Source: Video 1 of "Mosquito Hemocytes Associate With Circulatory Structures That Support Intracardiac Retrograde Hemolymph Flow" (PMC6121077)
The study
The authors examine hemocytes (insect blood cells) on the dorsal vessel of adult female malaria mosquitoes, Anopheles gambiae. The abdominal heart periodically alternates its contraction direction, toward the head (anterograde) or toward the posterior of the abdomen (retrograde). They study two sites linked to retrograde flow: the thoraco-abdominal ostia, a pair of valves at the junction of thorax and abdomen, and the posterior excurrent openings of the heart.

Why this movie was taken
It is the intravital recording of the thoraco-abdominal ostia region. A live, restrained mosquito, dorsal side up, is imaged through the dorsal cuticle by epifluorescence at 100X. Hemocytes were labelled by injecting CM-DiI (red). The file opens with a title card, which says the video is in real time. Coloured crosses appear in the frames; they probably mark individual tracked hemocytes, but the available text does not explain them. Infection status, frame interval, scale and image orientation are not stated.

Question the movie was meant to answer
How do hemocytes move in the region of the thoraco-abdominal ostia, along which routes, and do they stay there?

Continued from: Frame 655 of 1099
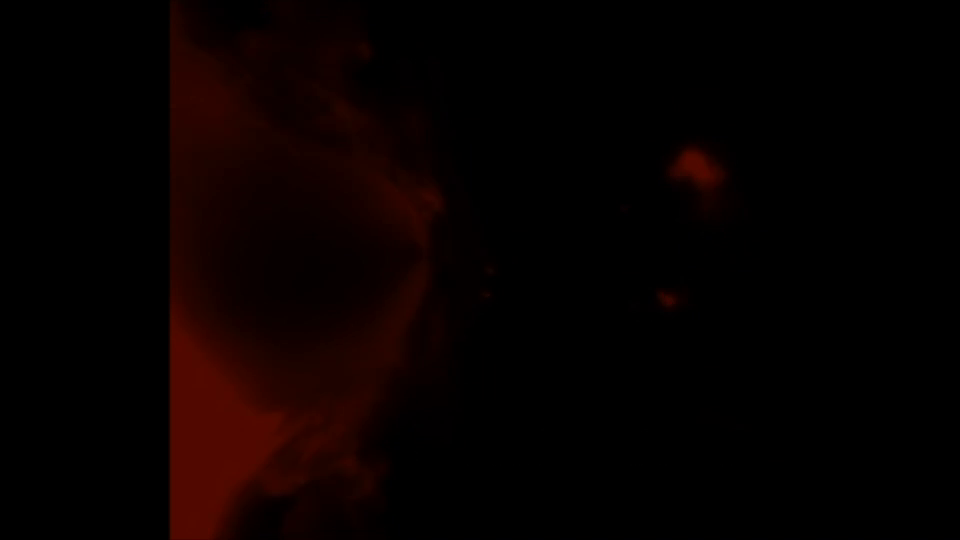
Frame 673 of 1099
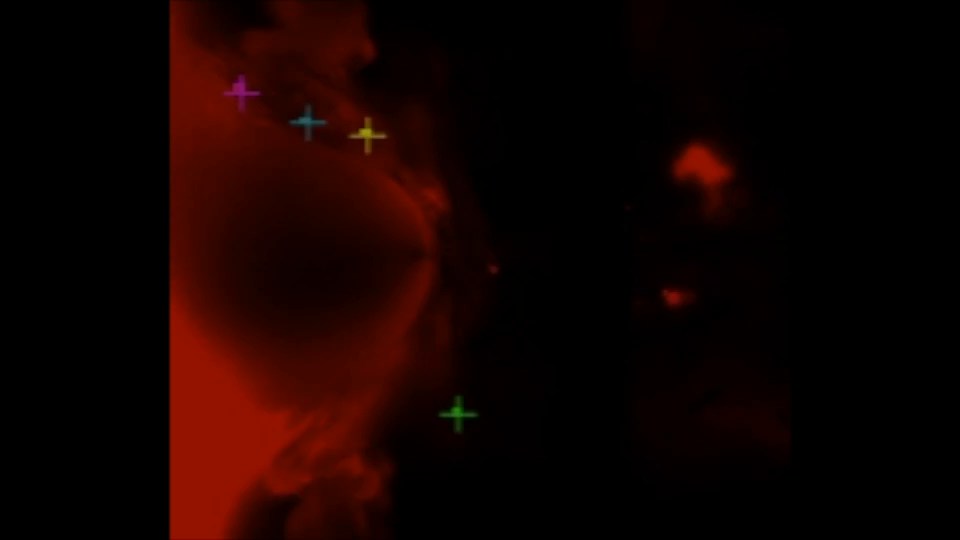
Hemocytes in the venous channels are now marked for tracking, but no transport has been shown yet. The authors have probably placed each cross on one CM-DiI-labelled cell. Three lie in a row along the posterior thorax, following the mapped course of one venous channel toward the ostia, and the fourth lies lateral to the junction on the opposite side. That arrangement fits delivery from both sides, but the marks hold still as the picture fades in, and the cells beneath them cannot be told apart from the stained tissue.

The resident junction cell and both abdominal patches are in the places they held when the live clip first opened, and the newcomer beside the junction cell is missing. The footage has probably returned to its start, so neither fact is new evidence about attachment or entry. If retrograde filling is drawing hemolymph in, the marked cells should converge on the junction and then run posteriorly.

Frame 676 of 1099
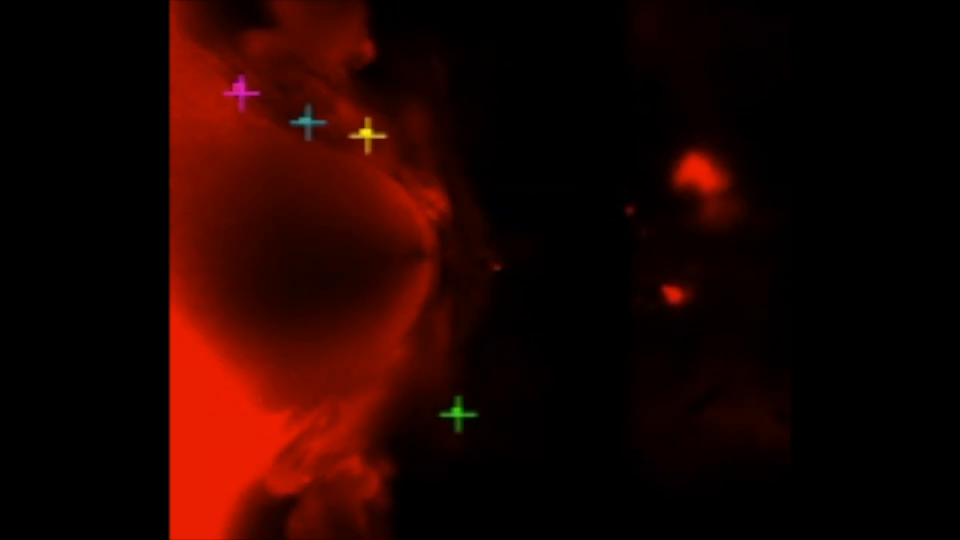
The abdominal wall or heart is tugging nearby tissue, while the four crosses stay still. Both abdominal patches shift slightly toward the midline in a single frame step, the one nearer the body margin more than the one beside the heart, and the thorax stays still. A heart contraction transmitted through alary muscles could do this, as could abdominal body-wall muscle; neither gives the flow direction. The resident junction cell moves only a little, probably carried by the tissue it touches.

The same inward dip appeared when the live clip first began, so this is the same recording replayed with tracking marks. Events in it are the ones already seen, and finding the junction cell and patches in place is not independent evidence of attachment. The still crosses cover too short a time to show that the cells beneath them are stalled or sessile.

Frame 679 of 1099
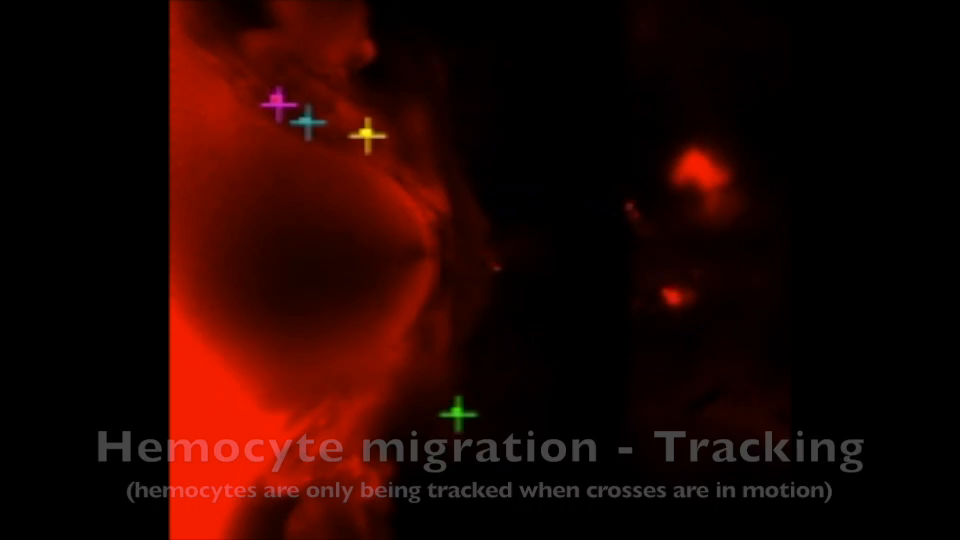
Hemolymph is probably carrying a hemocyte along one venous channel toward the thoraco-abdominal ostia. The authors' outermost track advances posteriorly and toward the midline, covering roughly an eighth of the straight-line distance to the resident junction cell in about a tenth of a second at ordinary playback speed. That is far too fast for crawling, so the caption's "migration" is best read as passive transport, consistent with suction by a retrogradely beating heart. The cell itself is hard to separate from stained tissue, and entry has not been shown.

The caption says cells are tracked only while their crosses move, so a still cross reports neither stalling nor adhesion.

Both abdominal patches shift slightly back from the midline, as tissue does when a muscular tug relaxes, while the junction cell barely moves. The off-midline companion is visible again, consistent with the replay.

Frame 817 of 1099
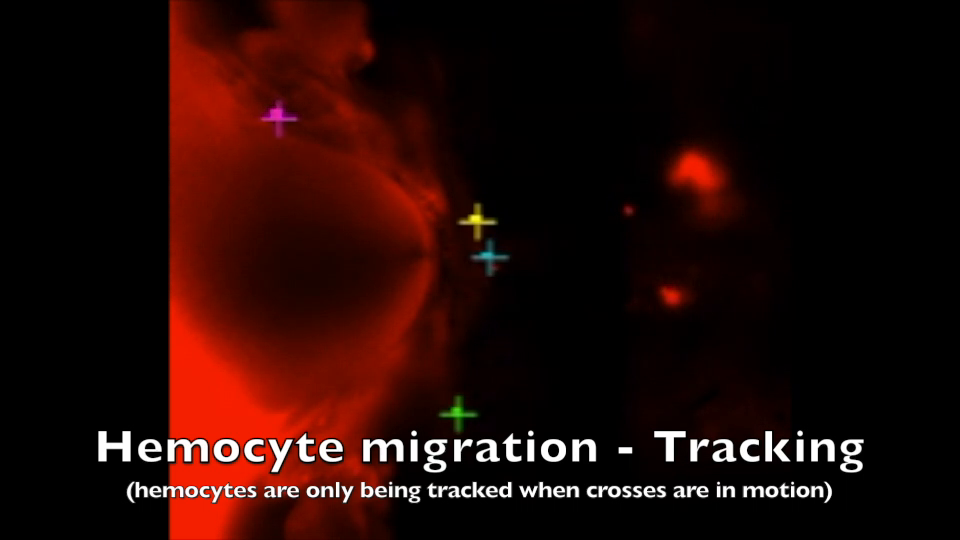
Hemolymph carries hemocytes from one venous channel to the thoraco-abdominal ostia, one after another. The authors' middle track creeps along the thoracic margin, then makes nearly all of the remaining path in about 18 frames (0.6 s at ordinary playback speed), with its fastest stretch at a pull of the abdominal patches toward the midline. It slips slightly back toward the head and stops beside the resident junction cell. About a second later the innermost cell's track leaps most of its path within some four frames, again at a pull, and ends lateral to the junction. Both runs therefore go with the beat, though the pull could be heart or body-wall muscle.

In the unmarked version of this stretch the first cell sits beside the junction cell for only a few frames and then vanishes, so it did not settle in view; entry or loss of focus would look alike. A spot appears beside the midline patch about a fifth of a second after that track stops and rocks there for about a second. It could be a cell that had passed down the heart, or one already in the hemocoel; nothing links them.

The outermost track soon stops, and the opposite channel's has not moved, so two-sided delivery is not yet shown by the tracks.

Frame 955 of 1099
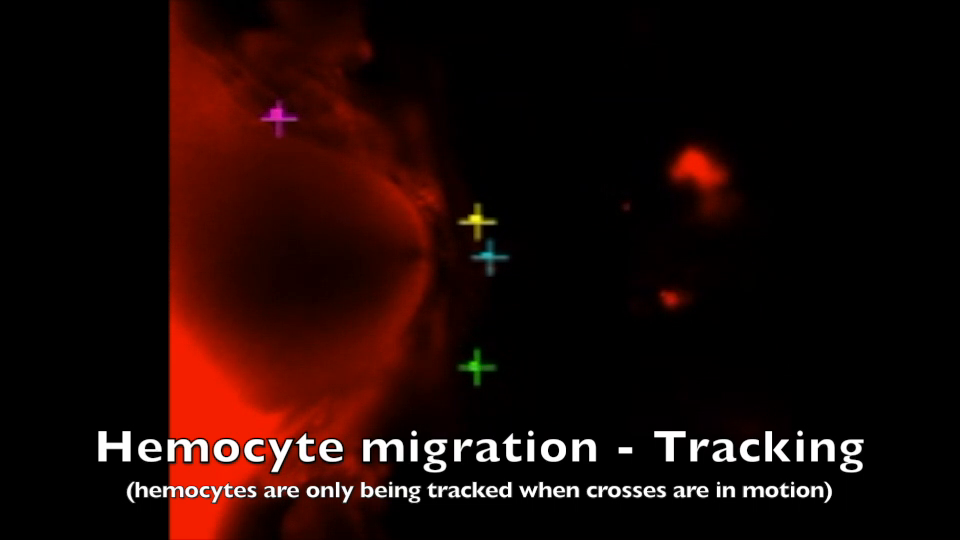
Hemolymph now also carries a labelled hemocyte toward the thoraco-abdominal ostia from the opposite side, so the tracks show both venous channels delivering cells to this junction. That cell advances one step inward with each pull of the abdominal patches toward the midline, about every 16 frames, and slides outward again between pulls. The slide is real, because the labelled spot itself goes back with the marker. Each beat leaves a small gain, and over the interval it covers roughly a third of its distance to the ostia.

The gains stop for about a second when the beat itself pauses, and resume with the next pull, which ties the transport to the pump or the abdominal wall and not to crawling. To-and-fro flow with a net inward drift fits a heart taking in hemolymph in pulses, but rocking tissue must add to it, and the contraction wave's direction is not resolved.

The three other crosses stay parked, so they say nothing about where those cells are, and no entry is seen. The anchored abdominal patches rock with the same beat.

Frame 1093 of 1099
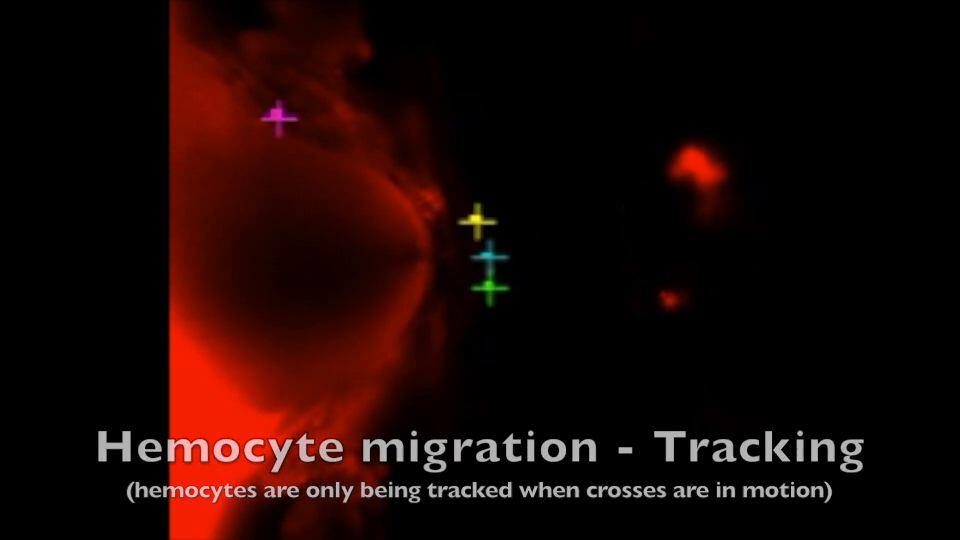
Hemolymph carries the hemocyte in the second venous channel almost to the thoraco-abdominal ostia, so cells now reach the inlet from both sides. As the abdominal beat returns after its pause and quickens, with intervals falling from about 22 frames to 14, the cell leaps inward at each pull and slides part of the way back. Its largest gains come within about a second at ordinary playback speed, and it covers about four fifths of its remaining distance before reaching a place just lateral to the resident junction cell. There its steps shrink to a small rocking although the beat continues. Brief contact with tissue at the valve, slower flow outside it or a path turning in depth could explain this.

Because this is a replay, the track follows the newcomer that came to rest beside the junction cell in the unmarked clip. It is one cell arriving in steps, not an independent repeat.

Both abdominal patches remain anchored. As the caption fades, no marked cell has been followed through the valve or posteriorly, so entry under retrograde flow remains inferred, and retention at the ostia is unresolved.

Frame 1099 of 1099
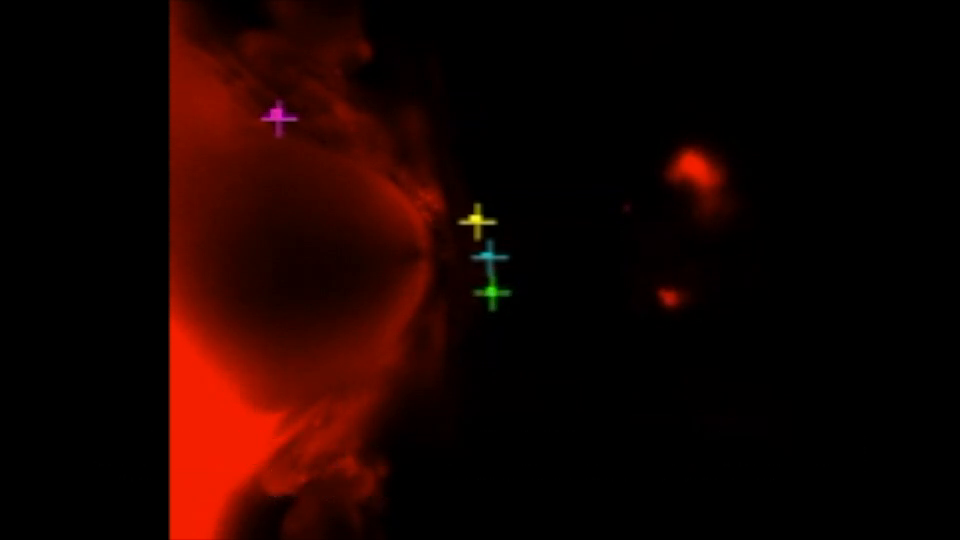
The hemocyte from the second venous channel hovers at the thoraco-abdominal inlet instead of visibly entering the heart. Its track slips slightly away from the midline and posteriorly in about a fifth of a second at ordinary playback speed, while the other crosses stay parked. This is in keeping with the small outward slide that has followed each of its inward steps; tissue movement or imprecise marker placement could also produce so small a shift. The authors are still following this cell outside or at the valve.

The faint off-midline abdominal point reappears at its old site, fitting tissue moving through focus, and both patches remain anchored. The movie therefore shows stepwise delivery along both venous channels to the ostia, in time with an abdominal beat, with a resident cell probably attached there. Entry and posterior transport under retrograde beating remain inferred, and whether arriving hemocytes settle is unresolved.

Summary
The mosquito's dorsal vessel pumps hemolymph through an open body cavity. In other work, retrograde heartbeats draw thoracic hemolymph through the thoraco-abdominal ostia, then drive it posteriorly. The map (frames 130-232) places one venous channel on each side of this inlet.

Live recording runs from about 247 to 658. Tissue on both sides of the heart is pulled toward the midline about every 16 frames, near two per second at 30 frames per second, with a gap of about 30 frames (495-525) and then a faster rhythm. In one channel, CM-DiI-labelled cells move toward the junction; one appears beside the resident junction cell and vanishes (303-309). On the other side, a cell ratchets inward once per beat, sliding back between beats, until it hovers beside the junction cell (about 377-655). A cell streaks near the heart line at 393, direction unknown. The junction cell and two abdominal patches only rock in place.

The same footage then replays with tracks (667-1099). Two tracks from one channel end beside or just lateral to the junction (679-817); one from the opposite channel reaches it (817-1099).

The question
The movie answers partly. Routes are the clearest result: hemocytes travel both venous channels to the ostia, in rapid pulses locked to an abdominal beat. That means passive carriage, though the beat could be the heart or body-wall muscle, and its direction was not resolved.

Entry, stated on the title card, is not directly shown: no tracked cell is followed through a valve and down the heart. Cells disappearing at the inlet fit entry or loss of focus, and the display is almost black just behind the ostia, so dim cells there could be missed. On staying, the first arrival left view within a few frames, the last hovered at least a second, and one cell held its place throughout 247-655.

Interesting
First, the second-channel cell advances in time with the beat, and its gains stop when the beat pauses (495-525, replayed 917-947). Timing is well supported; whether the pause marks a heartbeat reversal is a guess. High-speed imaging of the heart wall together with inert beads would show which phase and direction moves cells, and separate flow from tissue rocking.

Second, the junction cell holds its place while others travel (247-655). It may be a sessile hemocyte sampling incoming hemolymph. Attachment is likely; its exact site and function are uncertain. Confocal imaging with a muscle stain, hemocyte marker and injected fluorescent bacteria could test both.

Third, two abdominal patches persist with only small rhythmic movements. Since CM-DiI labelled hemocytes and not other cells in earlier work (PMC3510235), they are probably clusters of sessile hemocytes, one beside the heart and one on the body wall or fat body. Anchoring is well supported, identity less so. Dissection with nuclear, muscle and hemocyte markers would resolve it.

